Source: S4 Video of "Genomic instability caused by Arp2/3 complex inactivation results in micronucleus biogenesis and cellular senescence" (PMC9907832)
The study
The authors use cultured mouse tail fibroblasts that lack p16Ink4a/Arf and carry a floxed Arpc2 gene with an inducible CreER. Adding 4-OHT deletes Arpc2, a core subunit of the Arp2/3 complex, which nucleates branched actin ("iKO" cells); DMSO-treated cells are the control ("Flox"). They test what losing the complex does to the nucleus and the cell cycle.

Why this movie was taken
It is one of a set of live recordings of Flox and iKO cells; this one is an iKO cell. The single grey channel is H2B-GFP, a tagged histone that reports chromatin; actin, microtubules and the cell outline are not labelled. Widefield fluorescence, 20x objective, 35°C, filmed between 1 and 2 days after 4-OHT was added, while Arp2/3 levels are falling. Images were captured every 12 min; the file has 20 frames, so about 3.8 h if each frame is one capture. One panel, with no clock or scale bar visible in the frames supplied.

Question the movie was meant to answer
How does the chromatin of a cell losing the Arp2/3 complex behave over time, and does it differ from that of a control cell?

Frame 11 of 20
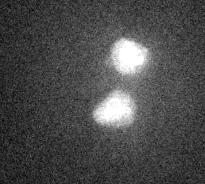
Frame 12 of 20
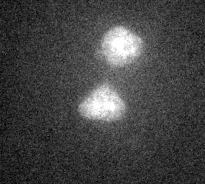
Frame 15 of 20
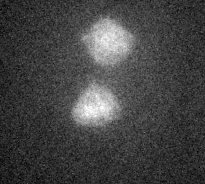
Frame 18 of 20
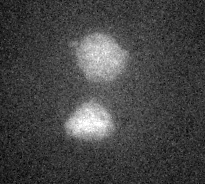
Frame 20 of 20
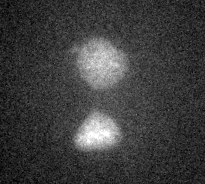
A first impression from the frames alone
A small dim chromatin body emerges beside one daughter and ends apparently detached, probably a late-resolving micronucleus. Seen: a faint H2B-GFP haze lies on this flank in frame 10, a smudge in frame 12, a touching knob in frames 14-16, and a dim body across a narrow gap in frames 17-18, still present in frame 20. Frame 10 is earlier than the notes' first mention. Known: chemical Arp2/3 inhibition in RPE-1 cells impaired congression and produced micronuclei (PMC6520610). Inference: chromatin was left outside the main set, or budded from the nucleus, in a cell probably losing Arp2/3. The slow appearance could be budding, or a lagging fragment unmasked as the glare of the condensed mass faded. The body looks much too dim for a whole chromosome unless it is out of focus. No lagging chromosome is resolved in mitosis.

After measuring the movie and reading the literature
A micronucleus the authors already marked
In one Arp2/3-depleted cell, a speck with under about 1% of a daughter nucleus's histone signal is seen beside that nucleus over five frames after division; the authors already mark it as a micronucleus, and the movie cannot show whether it was left behind in mitosis or budded off later.

What cannot be tested comes first. One widefield H2B-GFP channel of one cell cannot show whether the object has an envelope, whether it is joined to the nucleus above or below the plane, or whether losing Arp2/3 caused it.

What is seen is a compact spot beside one daughter of one cell, clear in five of the eleven frames claimed (16-20). It scores 24-30 where control stretches of the same rim reach at most 14, and it holds roughly 0.6-0.8% of that daughter's signal, suggesting a small fragment. A touching knob is visible in frames 14-15 but not reliably measured. The haze in frames 10-13 is not separable from glare.

Several measurements go against a stronger reading. The same filter scored 21-32 on a bare nuclear corner in S5, so it cannot by itself tell a body from a corner. A second test, asking whether brightness rises again beyond the edge, gives nothing at that corner and 5-8 grey levels at this spot in frames 17-19. That favours a real separate object, but noise elsewhere in this movie reaches 12-13, and the rise is only 4 in frame 20. The bearing also jumps by 27 degrees between frames 15 and 16 while the nucleus's blunt corner hardly turns. The knob and the later body are therefore probably, not certainly, the same thing.

The best reading is a micronucleus or bud made around mitotic exit. I favour a fragment left at the chromatin edge, hidden at first by glare, because the paper finds micronuclei after 23% of 52 depleted and 6% of 63 control completed mitoses, damaged fragments off the plate, and interphase budding in at most 2 of 330 nuclei. Late budding is possible but less likely. Satellites also appear in 2 of 5 other movies opened, S3 and S6, both depleted cells; the touching-then-separate sequence appears in none. The two control clips end three to four frames after anaphase, too early to count as negatives.

This is not new. Fig 5A's fourth row is this movie, and its arrowheads at 108, 180 and 228 min mark this flank and body. Arp2/3 inhibition gives micronuclei in RPE-1 cells and, in the same paper, other mouse lines. The nearest independent live study, in HeLa cells under replication stress, shows both stray chromatids beside the main mass and buds that detach. Nothing remains as new in kind.

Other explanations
1. Early-G1 budding and separation (frame 17, about 120 min after the first anaphase frame). For: shoulder first, then a step outward. Against: at most 2 of 330 interphase iKO nuclei budded in the paper; the knob and body bearings do not match without rotation that the nuclear corner does not show. About 25%.
2. Still-attached bleb at frame 20. For: dip absent or 4 levels in frame 20. Against: no neck resolved. It overlaps with the others; about 40% that some connection remains.
3. Debris or a non-DNA speck drifting in or into focus. For: the bearing jump. Against: it keeps its bearing for five frames while the nucleus drifts. About 10%.
4. Non-round nuclear outline mistaken for a body. My filter does make this error: S5 scored 21-32 in frames 15-18 at a nuclear corner without a satellite. The outward-rise test is 0 at that corner but 5-8 in frames 17-19 here, and the spot is visible in crops, so this is unlikely for 17-19. It remains open for frames 14-16.
5. Glare or noise. Unlikely for 16-20; a sufficient explanation of the haze in 10-13.
6. Background micronucleation unrelated to Arp2/3: about 6% of Flox mitoses also give one, so one cell cannot assign cause.

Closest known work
PMC9907832 (source, opened): the same body in the same cell, already marked and counted. Left over: only the change from touching to apparently separate, in one cell.
PMC2851613 (opened), nearest independent paper: HeLa H2B-GFP under hydroxyurea; micronuclei from lagging chromatids, including ones beside the mass or nearer the pole; buds just after mitosis without a visible bridge (98/344); buds that rarely detach as micronuclei. Same kinds of event; different cell and stress. Nothing is left as new in kind.
PMC6520610 (opened): CK-666, CK-869 or Arpin in RPE-1 gives congression failure and micronuclei; the first reader's citation is accurate.
PMC7502055 (abstract opening only): fates of micronuclei in HeLa-H2B-GFP.

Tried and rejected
Angular-median peak search: before frame 17 it found light between the daughters. Radial fit at 135 deg in frames 10-11: an off-round outline. Matched filter alone as proof of a body: rejected after S5's corner scored 21-32 without a satellite, and because the untouched lower daughter also reached 22 v 20 in frame 19 and S1 frame 6 reached 22 v 12 (condensed anaphase chromatin). In-plane rotation as the reason for the bearing change: the blunt corner moves only 18 to 12 deg over frames 10-19, with a stray value in frame 20. Synthetic bodies in frames 8-13: too close to rim variation to prove absence. Rise test in S1-S3 and S5: mostly 0, but these movies are brighter or smoother or clipped, so noise is not matched. Flox clips as negatives: too short.

